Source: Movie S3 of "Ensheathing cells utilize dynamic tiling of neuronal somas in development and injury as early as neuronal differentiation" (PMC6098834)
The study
The authors film living, anaesthetised zebrafish by spinning disk confocal microscopy to follow the glial progenitors that wrap DRG neuron cell bodies, in normal development and after laser injury.

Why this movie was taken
It is the uninjured control for a peripheral axon injury experiment. In a Tg(sox10:eos) animal, a laser cut of about 8 µm was made at 72 hours post fertilization in a peripheral sensory axon, about 100 µm from its ganglion. The DRG filmed here is the adjacent one, whose own nerve was not cut. Eos is a fluorescent protein driven by sox10 regulatory sequences; it labels DRG cells, including the ensheathing cells, and also shows the DRG neuron and its axon. Single greyscale panel, probably a confocal z-projection; one frame every 5 min, with the clock running from 0 to 395 min. The red arrowhead marks an ensheathing cell. No scale bar is visible.

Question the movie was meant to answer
How do the ensheathing cells of a DRG behave over several hours when its own peripheral axon has not been injured?

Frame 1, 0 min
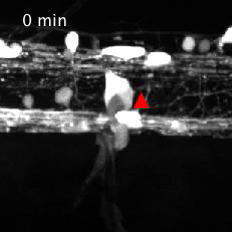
The dorsal root ganglion (DRG) is a small sensory station beside the spinal cord. Each DRG neuron sends a peripheral axon toward the skin and other targets and a central axon into the dorsal spinal cord, while neural crest-derived glial progenitors wrap its cell body. In other work, such satellite glia completely envelop the neuron and change when its axon is injured (PMC7524726). Here the cut was made in a neighbouring ganglion's axon, so this ganglion tests what ensheathing cells do without direct injury, and whether distant damage disturbs them.

At 0 min the ganglion is compact and intact. A strongly Eos-positive body tapers dorsally toward the longitudinal tract where the central axon would enter, which suits the neuron. But DRG neurons express this reporter only transiently while their glia carry it too (PMC5397050), so the dimmer cell wedged into its ventral end could be the neuron instead. The marked ensheathing cell appears to hug the bright body's flank, though saturation hides their border. An angular, bright cell lies just ventral, either part of the ganglion or an overlapping spinal cord cell. Faint processes descend from there, probably peripheral nerve with associated glia. The labelled cells within the cord are probably oligodendrocyte-lineage cells and some neurons. Contact looks close, but one frame cannot show whether the glia are moving or dividing.

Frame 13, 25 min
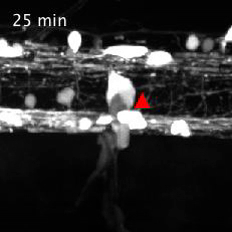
The ganglion holds its arrangement over these 25 minutes. The bright body keeps its tapered dorsal end, the marked ensheathing cell stays against its flank, and the dimmer cell still presses into the ventral side. None of these cells rounds up or divides, and none leaves. The peripheral processes also persist without visible breakage or beading, as expected of an uncut nerve. The contacts between the ganglion's cells therefore look stable so far, though slower or finer membrane movements could go unseen, especially in saturated areas.

The spinal cord's ventral tract does look different: strongly Eos-positive bodies, probably oligodendrocyte-lineage cells, become distinct on both sides of the ganglion, mostly within 15 minutes. Several emerge almost together, too fast for new Eos expression, so the tissue has probably settled slightly in depth and brought them into the imaged volume. The angular cell beside the ganglion broadens over the same period, which slightly favours its being a cord cell, although real spreading remains possible.

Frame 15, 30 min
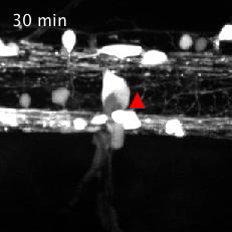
The ganglion and its ensheathing cells show no visible change over these five minutes. Ganglion, cord cells and peripheral nerve all shift along the body axis by about the same amount, so the fish or stage moved and no cell migrated. Relative to the bright body, the marked ensheathing cell keeps its place on the flank and the dimmer cell still fills the ventral notch, which suggests that their contacts hold for now. Five minutes is too short to exclude slow remodelling.

The angular cell and the other ventral tract cells keep the shapes they had at 25 min. A pause in the angular cell's broadening fits the idea that the tissue had been settling, though a cell that had finished spreading would look the same. In the dorsal cord, a pear-shaped cell carries a thin process running ventrally through the tract, a form that suggests a neuron. The same process is traceable from 0 min, so it is an established neurite and not new outgrowth.

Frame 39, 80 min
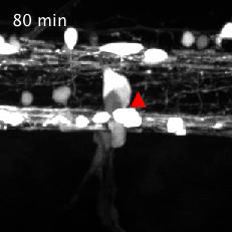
The ganglion's ensheathing cells stay in place for another 50 minutes, with no division or departure and no new gap. Inside a nearly constant outline, the borders do shift a little: the dorsal edges of both the marked cell and the dimmer wedge lie slightly farther dorsally by about 70 to 80 min, by less than a tenth of the ganglion's height since the start. The marked cell now reads more clearly as a moderately Eos-positive crescent along the bright body's flank. This could be slight glial spreading, but a small change in depth or in how the cells overlap would look the same. The peripheral processes remain continuous.

The dorsal cord is more active. The elongated cell in the tract above the ganglion loses its thin longitudinal process by about 55 min, while a short ventral process becomes distinct and brightens toward 80 min. Because its neighbours keep their shapes, this is probably real remodelling. Oligodendrocyte-lineage cells are known to extend and retract processes while sampling axons (PMC7523326), and this cell may be doing the same. Against it, the ganglion glia look comparatively static.

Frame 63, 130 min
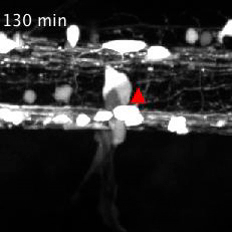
The ensheathing cells keep their contacts through 130 min, so this uncut ganglion still looks quiet. The marked cell stays on the bright body's flank, the dimmer cell keeps its wedge, neither divides nor leaves, and the peripheral processes remain continuous. The marked cell's crescent reads more evenly against the bright body, but its upper border and the wedge's have nearly stopped shifting and the ganglion's outline barely changes. The small early shift noted at 80 min therefore has not continued as progressive glial spreading.

The cord glia keep remodelling. The elongated dorsal cell retains its short ventral process and, late in the interval, again shows a slender process along the tract, consistent with an oligodendrocyte-lineage cell repeatedly probing axons. In the ventral tract, one blocky cell becomes more rounded and lobed. The angular cell beside the ganglion shows a short dorsal projection from about 85 min, but a trace of it was visible at 50 min before the arrowhead covered the spot, so it is probably not new.

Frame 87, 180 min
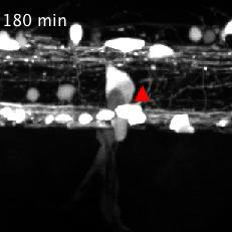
The ganglion's ensheathing cells hold their positions through 180 min, extending the quiet baseline to three hours. The marked cell remains a moderately Eos-positive crescent on the bright body's flank and the dimmer cell keeps its ventral wedge, now with a rounder dorsal edge. That small contour change could be slight glial remodelling or a depth change. Neither cell divides or leaves, and the peripheral processes stay continuous.

The clearest change near the ganglion is just below the cord, where a moderately Eos-positive cell at the top of the nerve narrows and its squared ventral end becomes tapered by about 165 min. Its brightness holds, so this is probably reshaping or rotation rather than fading. It may be nerve-associated glia, perhaps a motor exit point glial cell, which sits here on the motor root (PMC4181976).

The elongated dorsal cord cell draws in its longitudinal process from about 165 min, to a faint stub by 180 min, but its short ventral process persists. This repeated, one-sided withdrawal supports the probing idea. In the ventral tract, the lobed cell becomes angular and gains a small foot from about 160 min. The angular cell beside the ganglion looks more clearly two-lobed, perhaps through reshaping or because two cells overlap; no division is visible.

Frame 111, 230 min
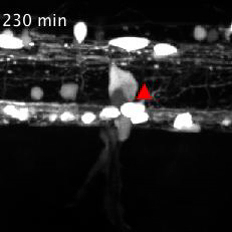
The ganglion's cells keep their positions and outline through 230 min, but their Eos signal is lower. By 225 min the crescent, the dimmer wedge and the peripheral nerve have each lost about a quarter of their starting brightness, and the strongly Eos-positive body, until now too bright to show a loss, turns patchy. The cord's axon tracts have faded even more, so the slow decline is not special to this ganglion; bleaching, a gradual depth drift or both would explain it. At 230 min the ganglion, the nerve, the tracts and even an unsaturated cord cell that had held steady all dim together within one 5 min step. A change that sudden and widespread points to the imaging rather than to the ganglion. Since the contour neither blebs nor fragments, death looks unlikely. The dim moment also weakens the border between the bright body and the marked crescent. The dimmer cell keeps its wedge, and no division or departure is visible.

In the cord, the elongated dorsal cell keeps its short ventral process to about 210 min, then shows only a blunt ventral peak. Its neighbour draws in a pointed end after about 185 min, and the footed ventral cell lengthens its foot along the tract. These cells, probably oligodendrocyte-lineage, therefore continue remodelling beside a quiet ganglion.

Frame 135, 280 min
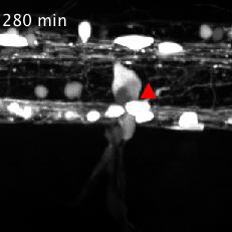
The ganglion's ensheathing cells still hold their places, and the signal dip at 230 min reverses at the very next time point. Ganglion, nerve, tracts and cord cell all brighten together by 235 min, so the dip was a momentary loss across the field, not Eos loss or death in this ganglion. The slower fading then resumes, and the bright body never returns to its early saturation. Its border with the marked crescent is back in the same place, which supports two separate cells there although it does not say which is the neuron. The dimmer cell keeps its ventral wedge, no cell divides or leaves, and the peripheral processes remain faint but traceable.

The cord cells keep remodelling. The footed ventral cell becomes blockier and extends a thin foot in both directions along the tract, perhaps an oligodendrocyte-lineage cell spreading along axons. In the dorsal tract, the neighbour that had drawn in its pointed end extends it again. Beside the marked cell, a finely branched process becomes a thicker, brighter hook. It could be a glial process or neurite, but the arrowhead hides its base, so I cannot assign it to the ensheathing cell.

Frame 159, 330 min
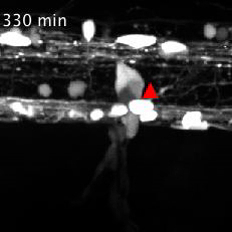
The ganglion's ensheathing cells remain quiet through 330 min. The marked cell keeps its crescent on the bright body's flank and the dimmer cell its ventral wedge, with no division, departure or new gap. Eos signal in the bright body continues its slow decline, but the outline and the border with the crescent hold, so nothing suggests glial spreading. The peripheral processes remain faint and continuous, with no sign that the neighbouring cut has disturbed this nerve.

In the cord, the angular cell's two lobes round up and the notch between them deepens gradually, continuing a change already under way by about 255 min. Because the two-lobed form has lasted for over two hours, far longer than cytokinesis usually takes, two touching cells are more likely than one dividing. The hooked process straightens and reaches obliquely dorsally. At about 285 min the angular cell's short dorsal process, also seen earlier, is uncovered again and points toward the hook's base, so the hook may belong to this cord cell rather than to the ensheathing cell. The footed ventral cell keeps reshaping above its foot.

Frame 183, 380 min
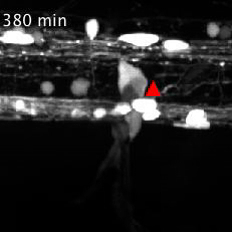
The ganglion's ensheathing cells stay quiet, taking the uninjured baseline past six hours. The marked cell keeps its crescent on the bright body's flank and the dimmer cell its ventral wedge, with no division or departure and their borders in nearly the same place. The peripheral processes stay faint but unbroken.

Just below the cord, the moderately Eos-positive cell at the top of the nerve, tapered since about 165 min, narrows a little more and ends in a fine ventral tip at 380 min. Nerve-associated glia, including motor exit point glia at this level (PMC4181976), or a ventral ganglion cell could extend along the axons in this way, though a slight depth change could also reveal the tip.

The cord cells remain more active. The footed ventral cell rounds into a dome, the smaller lobe beside the ganglion develops an uneven edge, and the straightened process curves back into a hook, consistent with reversible probing rather than steady outgrowth.

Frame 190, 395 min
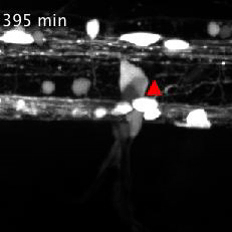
The ganglion's ensheathing cells finish as they began, in place within an intact ganglion. The marked cell keeps its crescent on the bright body's flank and the dimmer cell its ventral wedge; their borders read a little more clearly than at the start, but the outline does not change. Over 395 min neither cell visibly divides or leaves, and the faint peripheral processes stay continuous. In this one animal, a cut in the neighbouring ganglion's axon therefore provokes no obvious response here. Stable contact may reflect the absence of a local injury signal, though the movie cannot test that, and fine membrane turnover could escape detection.

The cell at the top of the nerve loses its fine tip by 390 min while keeping its overall taper, so the tip seen at 380 min was not sustained extension; slight retraction or a depth change could explain it. In the cord, the hooked process curls more tightly and thins, consistent with continued reversible probing, while the neighbouring cord cell bodies barely change.

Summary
In a DRG, glial progenitors wrap sensory neuron cell bodies whose axons run to the periphery and the spinal cord. This uncut ganglion holds its arrangement from 0 to 395 min. The marked ensheathing cell stays as a crescent on the flank of a strongly Eos-positive body, clearest from 80 min, and a dimmer cell keeps its ventral wedge. Their dorsal edges move by less than a tenth of the ganglion's height, mostly in the first 80 min. Neither cell visibly divides or leaves, and the peripheral processes remain continuous. Eos signal fades slowly in the ganglion, nerve and cord tracts, probably through bleaching, depth drift or both; the sharper dip at 230 min affects the whole field for one time point and is not a ganglion event.

A cell at the top of the nerve, possibly motor exit point glia, goes from a squared to a tapered ventral end between about 120 and 165 min. Cord cells, probably oligodendrocyte-lineage, are livelier. One dorsal cell loses its longitudinal process by 55 min, regains it by 130 and draws it in again by 180, while its ventral process lasts from about 80 to 210 min. A ventral cell grows a foot from about 160 min and becomes domed by 380 min. The angular body beside the ganglion becomes two-lobed by 180 min, and its notch deepens gradually through 330 min.

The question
Without injury to their own peripheral axon, the ensheathing cells stay in place and keep close apparent contact with the ganglion's other cells for over six hours. The 0, 80, 180, 330 and 395 min frames show this best: the crescent and wedge persist within a nearly unchanged outline, with no visible division or departure. In the companion movie of a ganglion whose axon was cut, the same reporter shows the cells visibly rearranging over a similar period, so a response of that size should have been noticed here. The movie answers the question partly. Saturation hides internal borders early on, and one label cannot say whether the bright body or the dimmer wedge is the neuron, since DRG neurons express this reporter only transiently (PMC5397050). It also cannot resolve fine membrane turnover, and this is one ganglion in one animal.

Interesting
First, the dorsal cord cell's processes appear and disappear over tens of minutes, which may be oligodendrocyte-lineage probing of axons. I am moderately confident of the remodelling but less sure of identity; an olig2 or nkx2.2a reporter with an axon label and faster imaging would test both.

Second, one angular body becomes two lobes over hours. Two overlapping cells sliding apart seems likeliest, but daughters of an unseen division remain possible. A nuclear histone reporter, combined with mosaic membrane labelling, would distinguish these.

Third, a process beside the ganglion thickens by 280 min, straightens by 330 min and hooks again by 380 min. It may belong to the angular cord cell and may be exploring, but its base is hidden, so confidence is low. Single-cell membrane labelling without an overlaid arrowhead would reveal its owner, and imaging ganglia in wholly uncut fish would show whether such activity depends on the distant injury.

